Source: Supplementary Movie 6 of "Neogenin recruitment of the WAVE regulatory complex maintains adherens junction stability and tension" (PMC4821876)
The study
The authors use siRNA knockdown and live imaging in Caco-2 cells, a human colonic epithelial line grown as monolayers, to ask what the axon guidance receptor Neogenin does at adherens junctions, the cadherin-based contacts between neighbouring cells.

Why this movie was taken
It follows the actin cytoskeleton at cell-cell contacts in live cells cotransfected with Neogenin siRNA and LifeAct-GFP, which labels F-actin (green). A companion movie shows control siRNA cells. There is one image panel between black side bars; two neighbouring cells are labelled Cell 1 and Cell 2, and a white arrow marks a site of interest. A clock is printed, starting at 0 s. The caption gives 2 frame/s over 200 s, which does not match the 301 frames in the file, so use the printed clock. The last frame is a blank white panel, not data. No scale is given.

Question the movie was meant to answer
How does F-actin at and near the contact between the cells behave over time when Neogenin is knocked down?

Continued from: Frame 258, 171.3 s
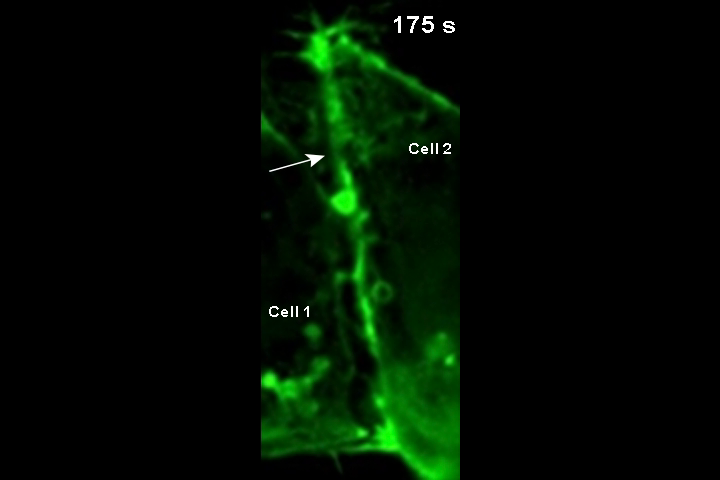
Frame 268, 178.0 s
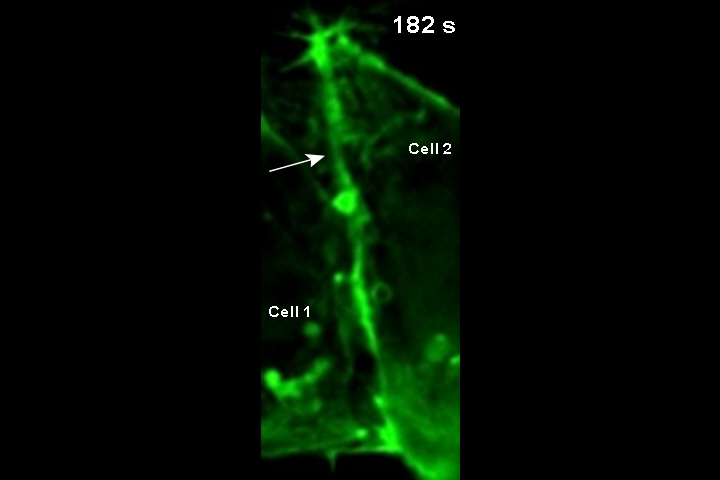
The junction has regained a nearly continuous F-actin belt, its most even state for some time, though one clock step cannot show whether it will last. Next to the arrow, the narrow spike is replaced by a softer strand running from the upper border to the bright body. Beyond the body, the oblique pieces merge into a faint band, and the beaded stretch near Cell 2's ring becomes thicker and smoother. Polymerisation and bundling probably both contribute. The body is slightly smaller but still attached.

The upper dark gap between the junction and Cell 1's parallel bundle now holds hazy F-actin, leaving a smaller hole below, while the arm seen at 175 s is reduced to a bright punctum with a faint link. A thin actin sheet may have spread across the gap, which would fit two edges of one cortex, but a sheet rising into focus could look the same.

In Cell 2, branched-looking filaments reappear between the junction and the outer edge, so that cortical web can rebuild within seconds unless it has returned to focus.

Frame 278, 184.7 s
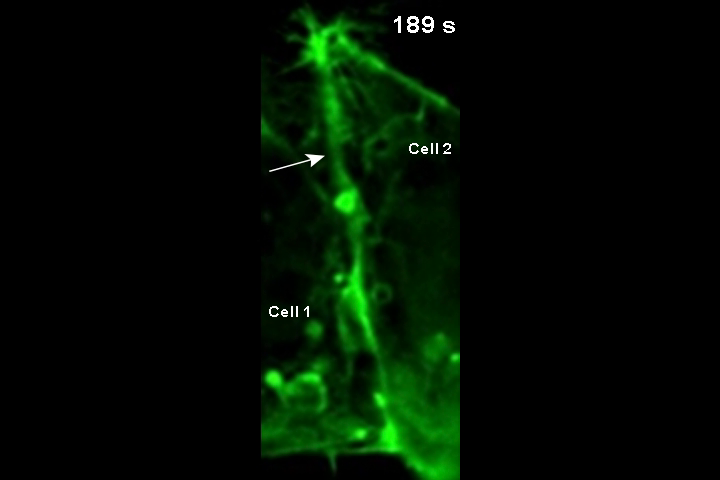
Cell 1's cortex is filling in against the junction, which strengthens the idea that the parallel bundle and the border belong to one connected actin network. Within one clock step, the haze between them becomes a brighter, wedge-shaped sheet that merges with the junctional strand near Cell 2's ring and ends sharply at the remaining hole. New branched actin probably spread between the two edges, although a sloping sheet rising into focus could look alike. Below it the belt stays thin, so this gain is local; beside the arrow the strand persists but softens, and the bright body remains attached.

In Cell 1, the lumpy arm is replaced by a curved shell around a dark round body. This third partial coating supports repeated actin assembly on a vacuole-like surface.

Cell 2's web sharpens, with a filament reaching the outer edge and fine fibres fanning from the upper corner, so its cortex is rebuilding too, unless focus shifted.

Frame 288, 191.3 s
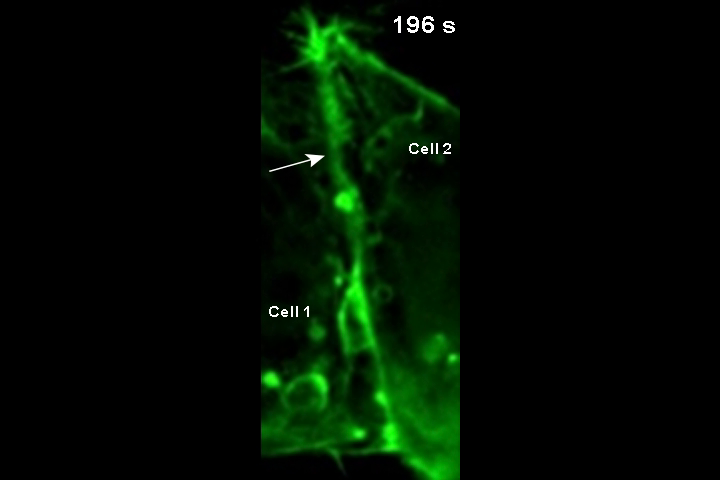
Cell 1's actin sheet beside the junction is reorganising into a rimmed compartment, so the filling-in at 189 s was not a step toward one solid belt. In a single clock step, F-actin thins in the middle of the wedge and sharpens along its edges: the parallel bundle brightens, and a crossbar now joins it to the junction where the sheet ended. The mesh was probably bundled at its margins by crosslinkers or myosin, perhaps around a membrane fold, although a different optical section through a pocket could look similar. The crossbar strengthens the case that the bundle and border are linked.

Inside Cell 1, the curved shell becomes a nearly complete ring around the dark body, the fullest coat since the earlier one collapsed.

The bright body loses nearly a fifth of its area but stays attached, with soft F-actin still lining the border around it. Cell 2's web stays clear and still reaches the outer edge, while its small ring beside the junction dims. The contact holds, while its actin keeps changing form without settling.

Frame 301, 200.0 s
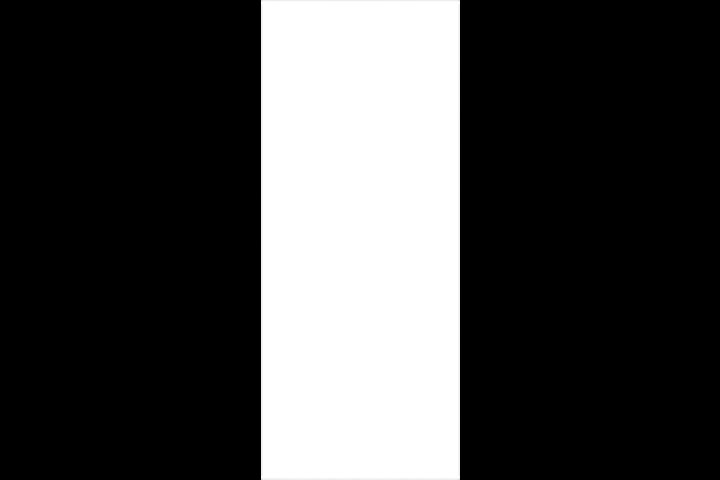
Cell 1's bundle stays joined to the junction at its upper end but has lost its lower link, so its actin connection to the border is again only partial. By 203 s, the last real image before the blank panel, the crossbar has gone, the bundle has thickened into a smooth curve with a free-looking lower end, and F-actin beside it on the border has broadened. The crossbar was probably severed or drawn into the bundle, unless it left focus.

Beside the arrow, the border strand dims and frays on the Cell 2 side, so the recent evenness did not last. The bright body loses more than a third of its area in this step but is still attached, so it is shrinking in place rather than leaving. Actin around Cell 1's dark body gathers into a thick bar on one side, while Cell 2's arc sharpens into a longer filament.

Over the whole movie the two cells stay in contact, but their F-actin never settles into a stable, even belt. In the companion control movie the belt stays broad, unbroken and much more alike from one image to the next. That fits poorly stabilised junctional actin after Neogenin knockdown, though one contact of each kind cannot show how typical this is.

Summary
Cadherin contacts depend on cortical actin that is constantly rebuilt yet stays coupled to the junction. In these Neogenin siRNA cells the two cells stay in contact, but their F-actin keeps changing form. It starts beaded and knotted (0 s), compacts near the lower corner (14 s), then partly peels away (21–42 s). The knot dissolves, its site losing more than half its signal by 70 s.

A dark pocket outlined by the knot's loop persists throughout. At 84 s a distinct actin ring closes around it and fills by 105–112 s; the body peaks near 119 s, then shrinks in place until 203 s. Next to the arrow, the belt falls to cytoplasmic level (98–119 s) and refills by 133 s.

From 126 s a space as dark as the area outside the cells opens between the border and a parallel Cell 1 bundle. It is largest at 161 s and mostly collapses by 175 s. The belt becomes more even (182 s) and frays again by 203 s.

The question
The descriptive answer is clear. After Neogenin knockdown, F-actin at this contact is uneven and unstable: bundles peel off (28–42 s), a dense body forms beside an interrupted belt (98–119 s), a regained strand frays (140–147 s), and a signal-free space opens and closes (126–175 s). Recovery at 182 s does not last.

The control LifeAct movie looks different: its broad belt is never interrupted and shows no such space. Fine actin structure correlates at 0.86 across 28 s in the control and 0.49 here, leaving out saturated pixels. In membrane-GFP movies, the control contact stays a line, while the knockdown contact carries round bulges and membranes that part and close.

This fits poorly stabilised junctional actin. Related work by the same group reports that Neogenin recruits the WAVE complex and Arp2/3 to cadherin contacts [PMC10620725], which could explain it but is not shown here. One contact per condition, imaged about every 7 s, cannot show how typical this is; LifeAct reports neither cadherin nor tension. Replicates and rescue are still needed.

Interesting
First, the bright body may be a membrane bulge that gains an actin cortex and contracts. Blebs elsewhere form a cortex after about 10–30 s of expansion and retract over 1–2 min [PMC4632591], close to the shrinkage here from 119 s. Confidence in the sequence is high, in the mechanism moderate. Membrane dye, E-cadherin and myosin II imaging in z-stacks, with Arp2/3, formin or myosin inhibition, would test it.

Second, rings and coats recur at similar places: around Cell 1's dark bodies, and in Cell 2 at nearly the same spot (0–56 s, then from 119 s). Long-lived pockets may be repeatedly coated with actin. Confidence is moderate to low, because focus could mimic this. Endosome or lysosome markers and fast volumetric imaging would help.

Third, the dark space beside Cell 1's bundle excludes even unbound probe, so it is probably a local parting of the two cells' membranes, or a vacuole, rather than cytoplasm behind a peeled bundle. Confidence in its opening and closing is high, in its identity low. A membrane marker, a dye in the medium and differently coloured cells would tell.

